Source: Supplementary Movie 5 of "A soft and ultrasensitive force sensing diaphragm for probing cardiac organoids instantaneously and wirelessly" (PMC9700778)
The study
The authors build engineered vascularized cardiac organoids from human iPSC-derived cardiomyocytes and endothelial cells (iPS-Foreskin-2 line). They place them in a soft PDMS culture well whose floor carries a thin, patterned, nanocracked platinum film on PDMS. The film's electrical resistance changes when it is strained. A soft PDMS probe on an x-y-z positioner can bring the organoid into contact with the film.

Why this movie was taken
It is one of several recordings made with a digital microscope while the sensor recorded force, so that optical and electrical readouts could be compared between organoids. It shows an organoid, described as millimetre-sized, on the diaphragm sensor in one view. No stain or fluorescent marker is described for this recording, and no drug or electrical stimulation is stated. The frames carry no labels, clock or scale bar; the parts of the set-up are not marked, and the frame interval and scale are not given.

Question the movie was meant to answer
What motion, if any, of the organoid can be seen by optical recording, and how large and regular is it?

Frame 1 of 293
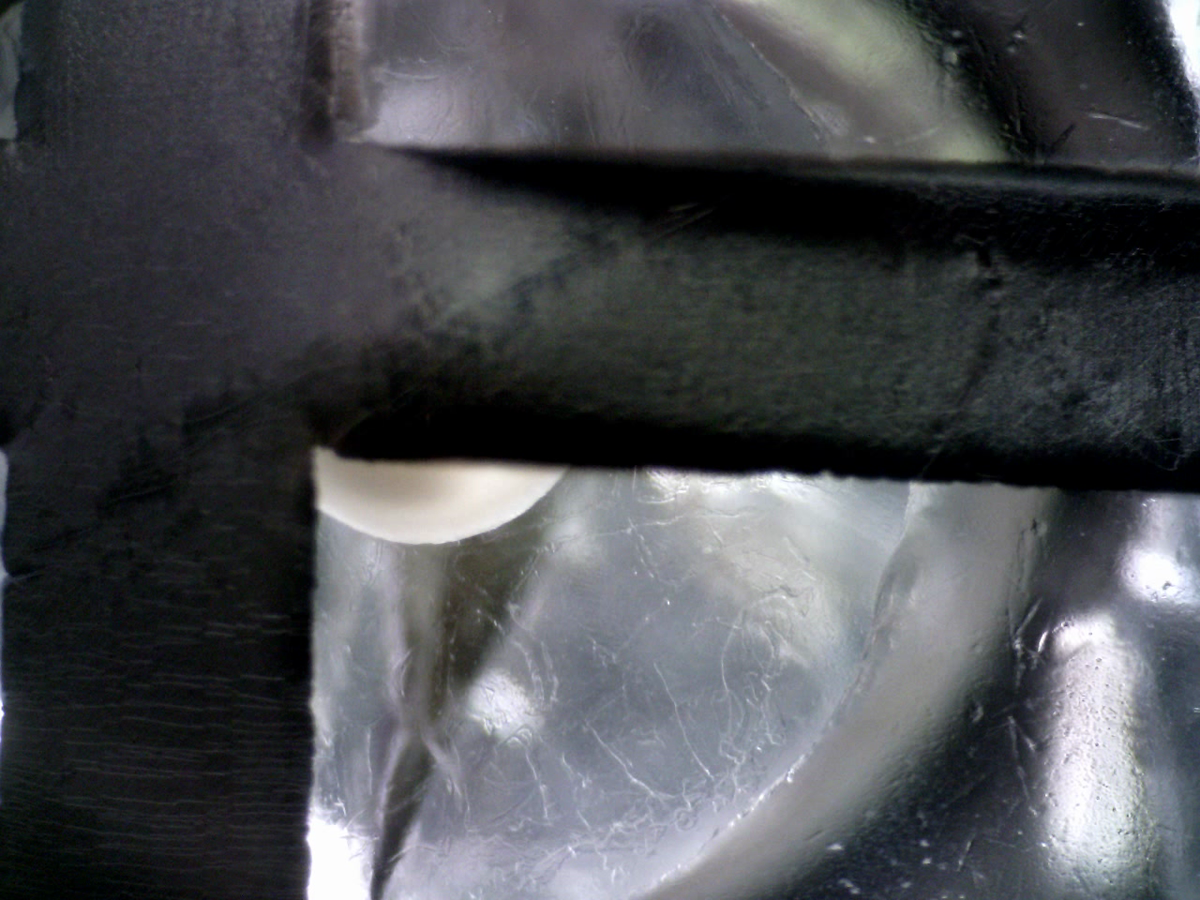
The organoid is a compact, millimetre-scale tissue of human iPSC-derived cardiomyocytes, with endothelial cells that can organise into vessel-like networks. In cardiac tissue generally, spontaneously active cells depolarise, gap junctions carry the action potential to their neighbours, and calcium entering through L-type channels triggers release from the sarcoplasmic reticulum. Calcium binding to troponin lets myosin pull on actin, and reuptake lets the tissue relax. If enough cells are coupled, these small shortenings add up to a beat of the whole organoid, which would strain the diaphragm beneath it and open the nanocracks in the platinum, raising its resistance. The recording asks how much of that motion can be seen from outside; with no pacing stated, any rhythm would presumably be the tissue's own.

The organoid is probably the pale, opaque body with a smooth convex margin, only part of which emerges from behind the dark bars. The bars are probably the opaque, patterned platinum film seen face-on in front of the tissue; the curvature of the exposed rim places the organoid's centre behind the place where they cross. Its opacity fits dense, light-scattering tissue, and its rounded, unbroken edge fits a cohesive aggregate, though neither shows that it is alive or beating. The clear, curved-walled area around it is probably the PDMS well and carries no visible tissue. One frame cannot tell contraction from rest, so this exposed margin is the reference for any later movement.

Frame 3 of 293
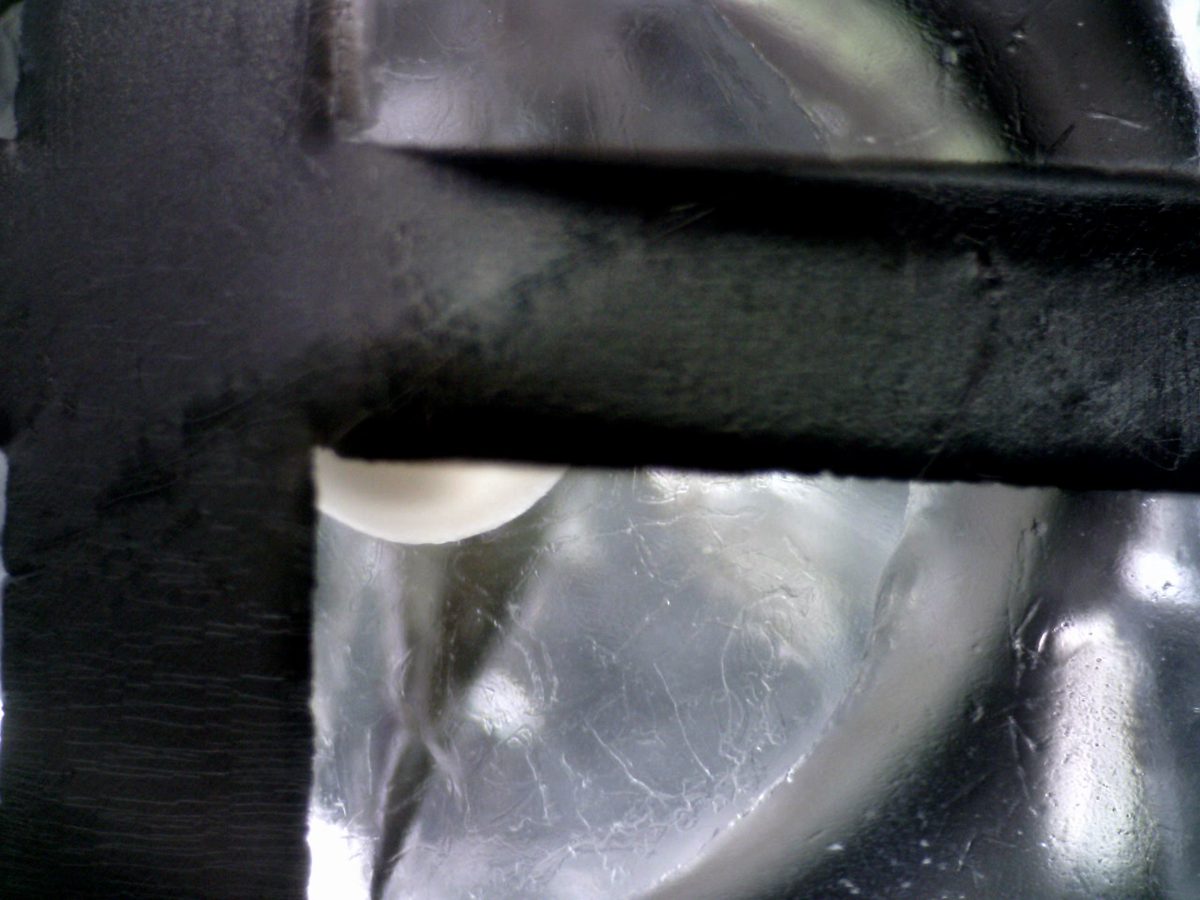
The organoid is already moving: its exposed rim edges outward and then starts to fall back, by about a tenth of a pixel, over these three frames, while the straight edge of the neighbouring bar stays put. The step is too small to notice by eye, but it belongs to the tissue margin and not to the camera or the mount. It is the scale of movement expected from weakly contracting cardiomyocytes, whose small shortenings shift the whole margin together when the cells are coupled.

The film dims slightly where the bars cross, directly over the organoid, as the rim falls back. That fits the tissue pressing on or tilting the diaphragm and then easing off. Three frames cannot show whether this repeats, nor which end of the movement is contraction and which is rest.

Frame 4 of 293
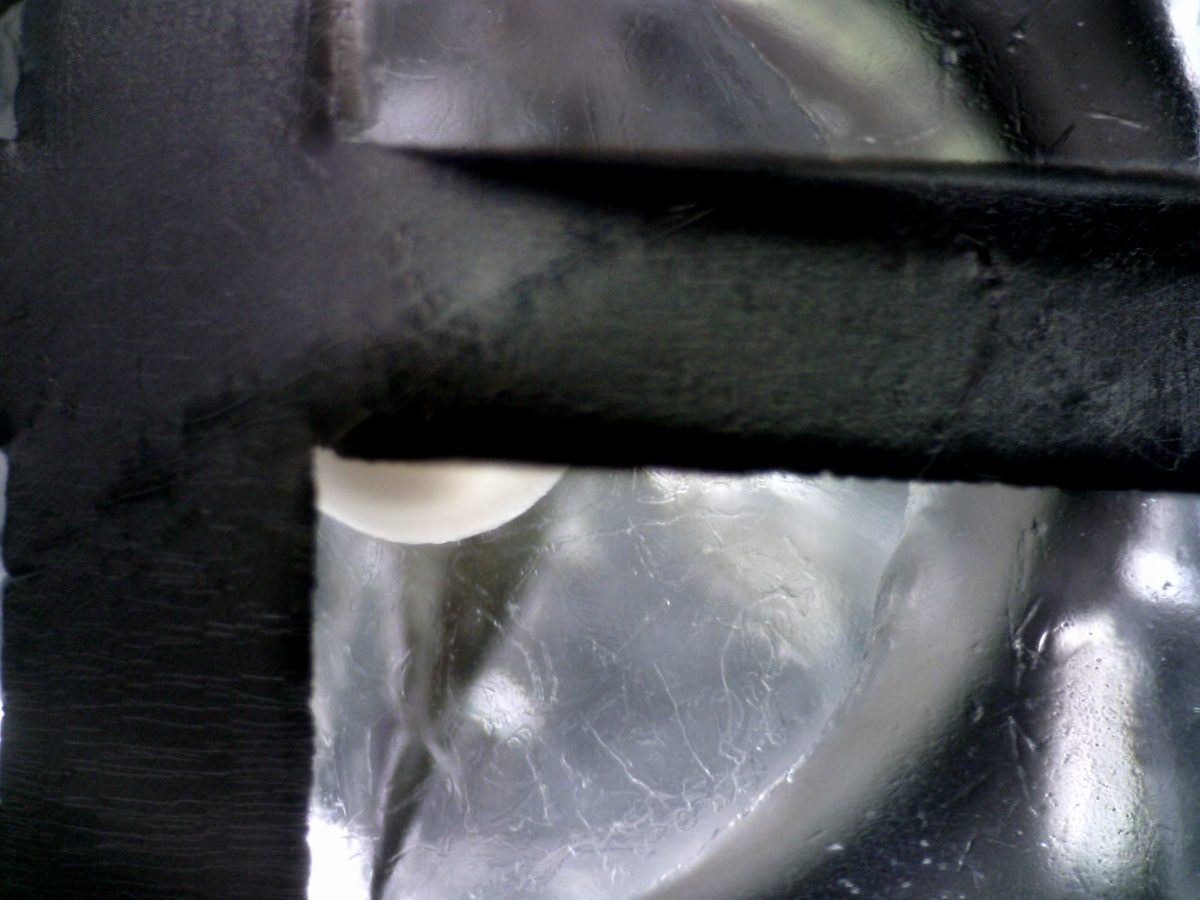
The organoid is in the middle of a return stroke: in this single frame step its exposed rim draws back by almost a fifth of a pixel, while the bar edges hold still. The film over the tissue dims at the same moment, so the tissue margin and the surface in front of it are changing together, as they would if the organoid were unloading the diaphragm.

This is probably relaxation. In this study's recordings of more strongly beating organoids, the film over the tissue brightens during the brief active stroke and dims afterwards; the same order here would make the dimming the time when calcium is being pumped back into the sarcoplasmic reticulum and cross-bridges detach. The rim's direction alone could not decide this, because a contracting aggregate may draw its edge in, or bulge where it is free while shortening elsewhere.

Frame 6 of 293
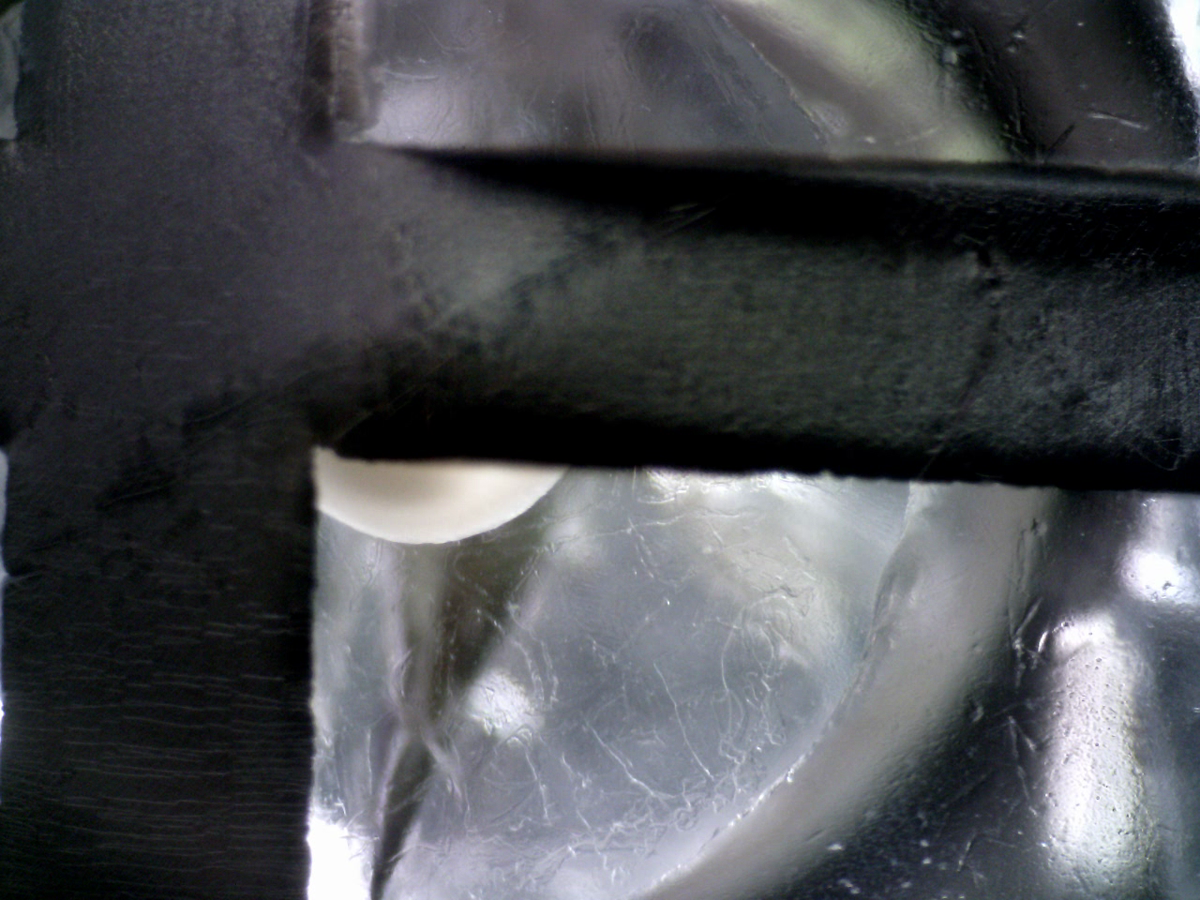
The organoid completes its return and comes to rest: the exposed rim covers the last tenth of a pixel between frames 4 and 5, then hardly moves to frame 6, and the film over the tissue continues to dim. The movement slows as it nears this inner position, the course expected when calcium reuptake lets the last cross-bridges release and passive elasticity restores the tissue's shape.

The rim's pause probably marks diastole, with the cardiomyocytes relaxed while any pacemaker-like cells drift back toward threshold. Human cardiac organoids in other work beat spontaneously at, for example, about 30 per minute [PMC5618030], but the frame interval here is unknown, so this return cannot be given a duration in seconds.

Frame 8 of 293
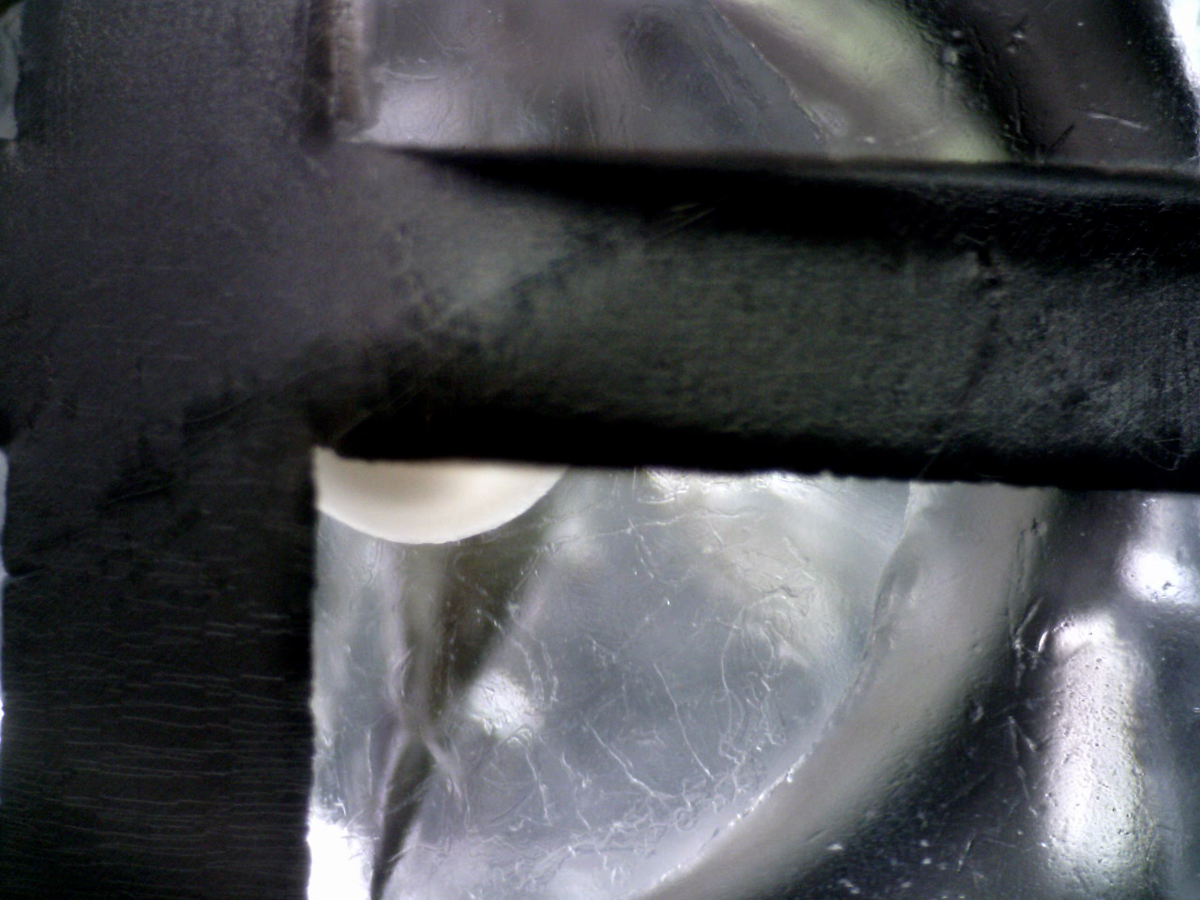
The organoid leaves its pause and starts a new outward stroke: the exposed rim stays at its inner position in frames 6 and 7, then advances by about 0.15 pixel in frame 8, while the film over the tissue brightens again. A second departure from the same position is the first sign that the movement repeats. Its abrupt start after a still interval fits a triggered event, such as an action potential spreading through coupled cardiomyocytes and releasing calcium, better than slow drift or settling.

The moving edge shows no dimples or patches going their own way at this resolution. In cardiac tissue generally, well-coupled cells shorten almost together, so a margin that moves as one piece would be expected here; the part of the tissue hidden behind the film cannot be judged.

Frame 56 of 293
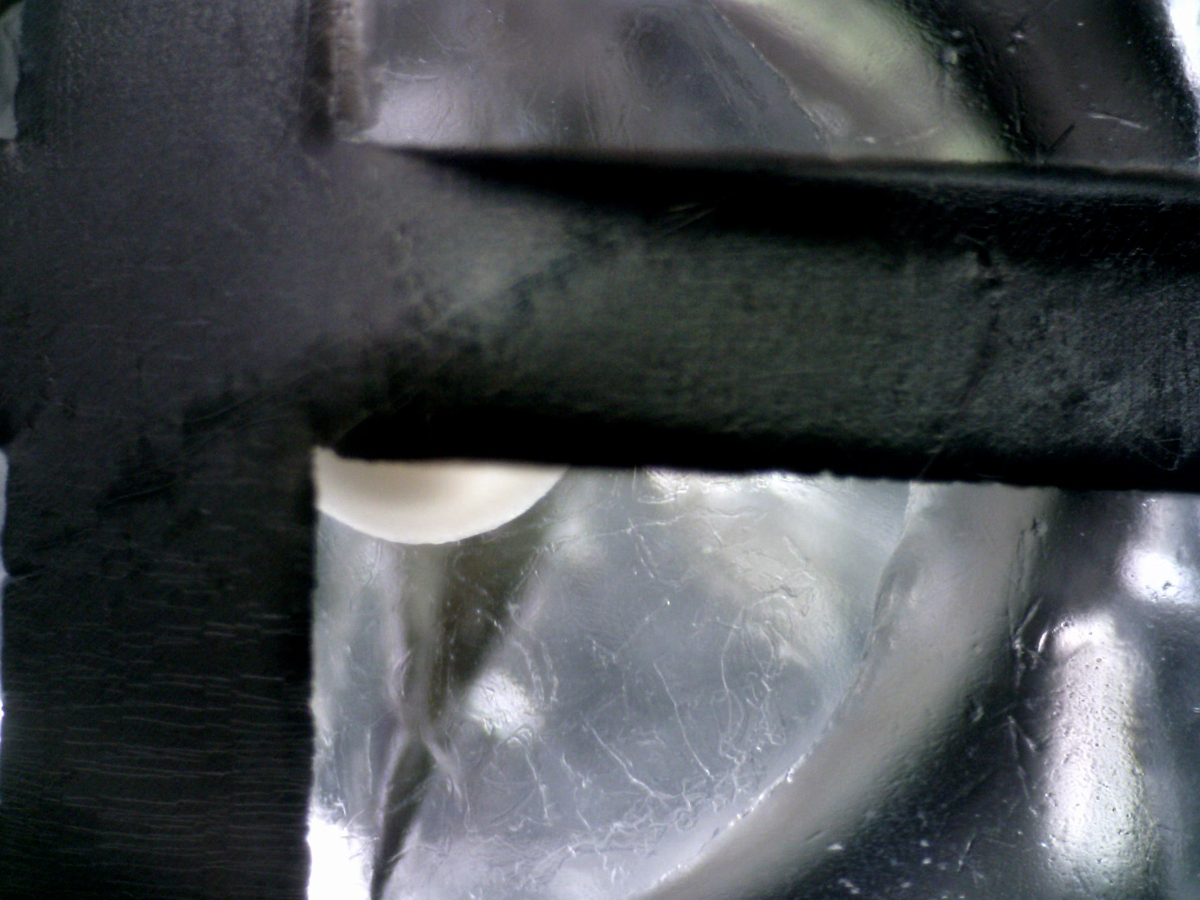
The organoid beats regularly through this interval: its exposed rim makes seven outward strokes, one about every 7.4 frames, and after each it returns to the same inner position. Each excursion is about 0.4 pixel, roughly a tenth of a percent of the width estimated from the rim's curvature, so the shortening of individual cells adds up to very little displacement at this edge. The repeating rise, return and pause is what coupled cardiomyocytes produce when calcium release and reuptake recur under their own pacemaking; no pacing is stated for this recording.

The film where the bars cross brightens with each outward stroke and dims with each return, so the beat also reaches the surface the sensor is made from, although no electrical trace is shown. By frame 56 the rim is outward again. Some neighbouring images at the end of the interval are repeats, so the length of that last plateau should not be read as a prolonged contraction.

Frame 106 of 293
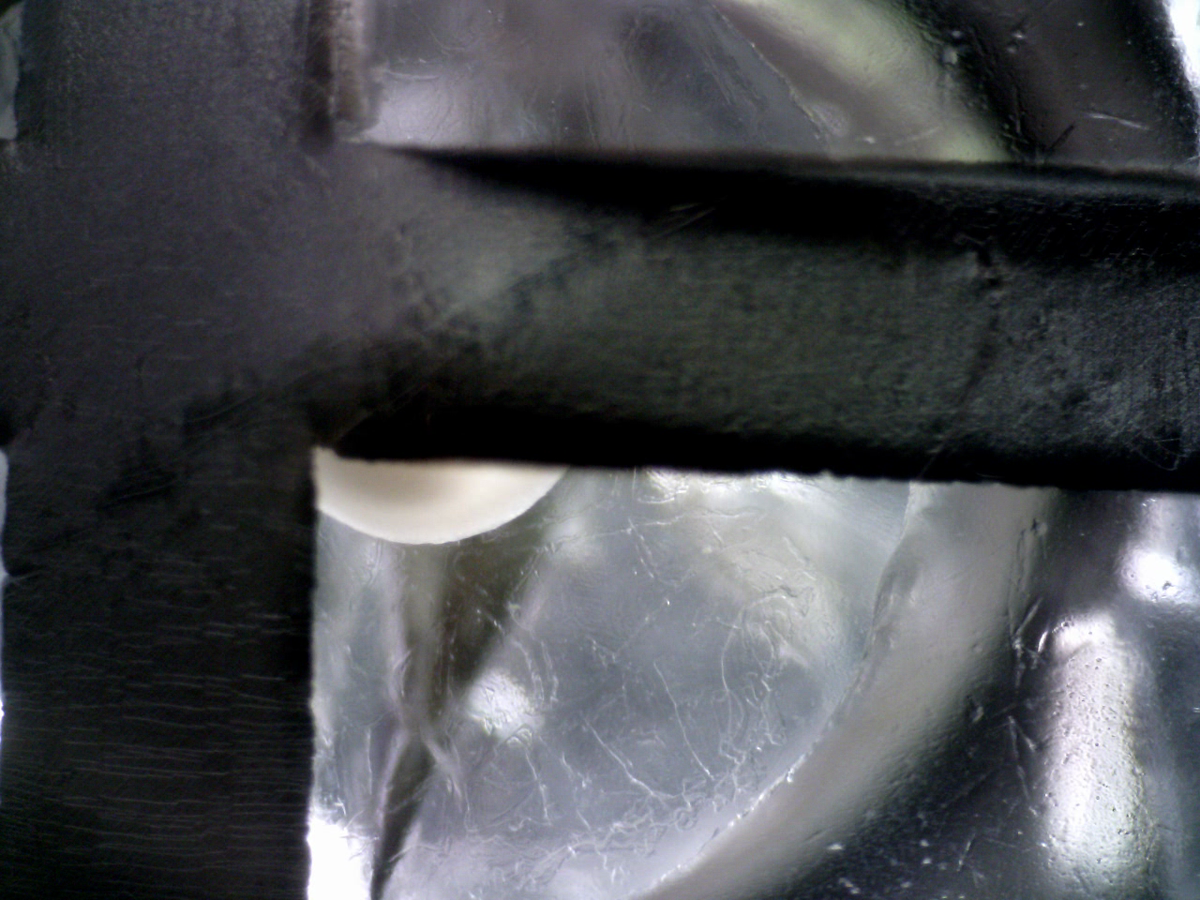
The organoid keeps the same rhythm: seven further outward strokes occur by frame 106, again about one every 7.4 frames, and in frame 106 the rim is in its outward phase. No beat is missed or doubled, which suggests that one pacemaking source, or a tightly coupled group of cells, drives the visible margin. The size of the excursion stays near 0.4 pixel, so there is no progressive loss of contraction and no sign of fatigue.

The margin comes back to nearly the same inner position after every beat. That argues against a rising resting tone, as might come from calcium overload, and against the organoid creeping on its support. The brightening of the film over the tissue continues to follow the rim and should therefore be read as part of the beat, while the film's outlying bars show no such rhythm.

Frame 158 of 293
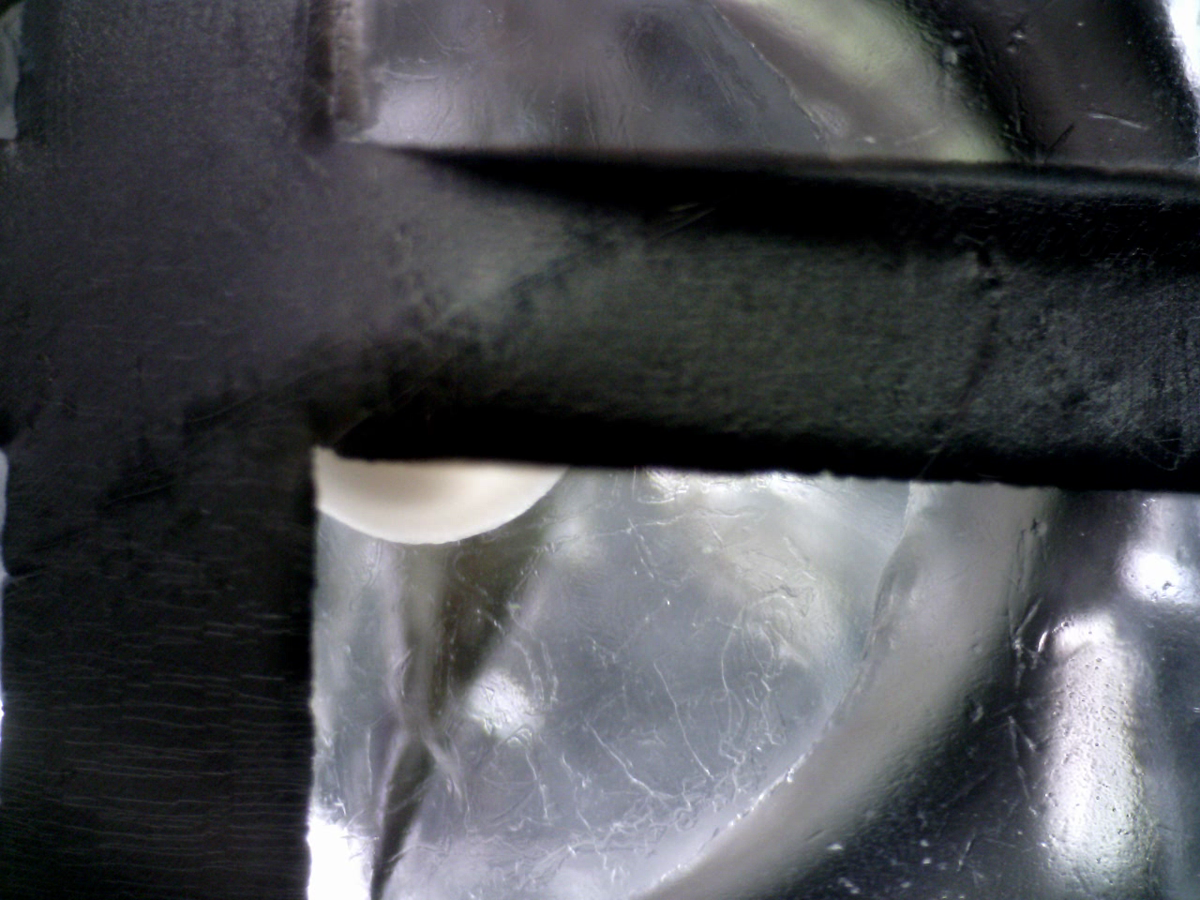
The organoid continues to beat evenly, with seven more outward strokes by frame 158, when the rim is again outward. The intervals vary by only a few tenths of a frame around 7.4, about as much as sampling once per frame would produce by itself, so any true beat-to-beat variability is too small to measure here.

Each cycle has a consistent shape: the rim swings out within one or two frames, stays out for about three, returns over two or three, and then rests. A fast onset followed by a slower return is typical of cardiac twitch in general, because calcium is released faster than it is pumped back and cross-bridges take time to detach. The rhythm is steady while the movement is tiny, so excitation is reliable and the weak link is the displacement it produces. Immature sarcomeres, few contracting cells, or restraint by contact with the diaphragm or probe could each account for that.

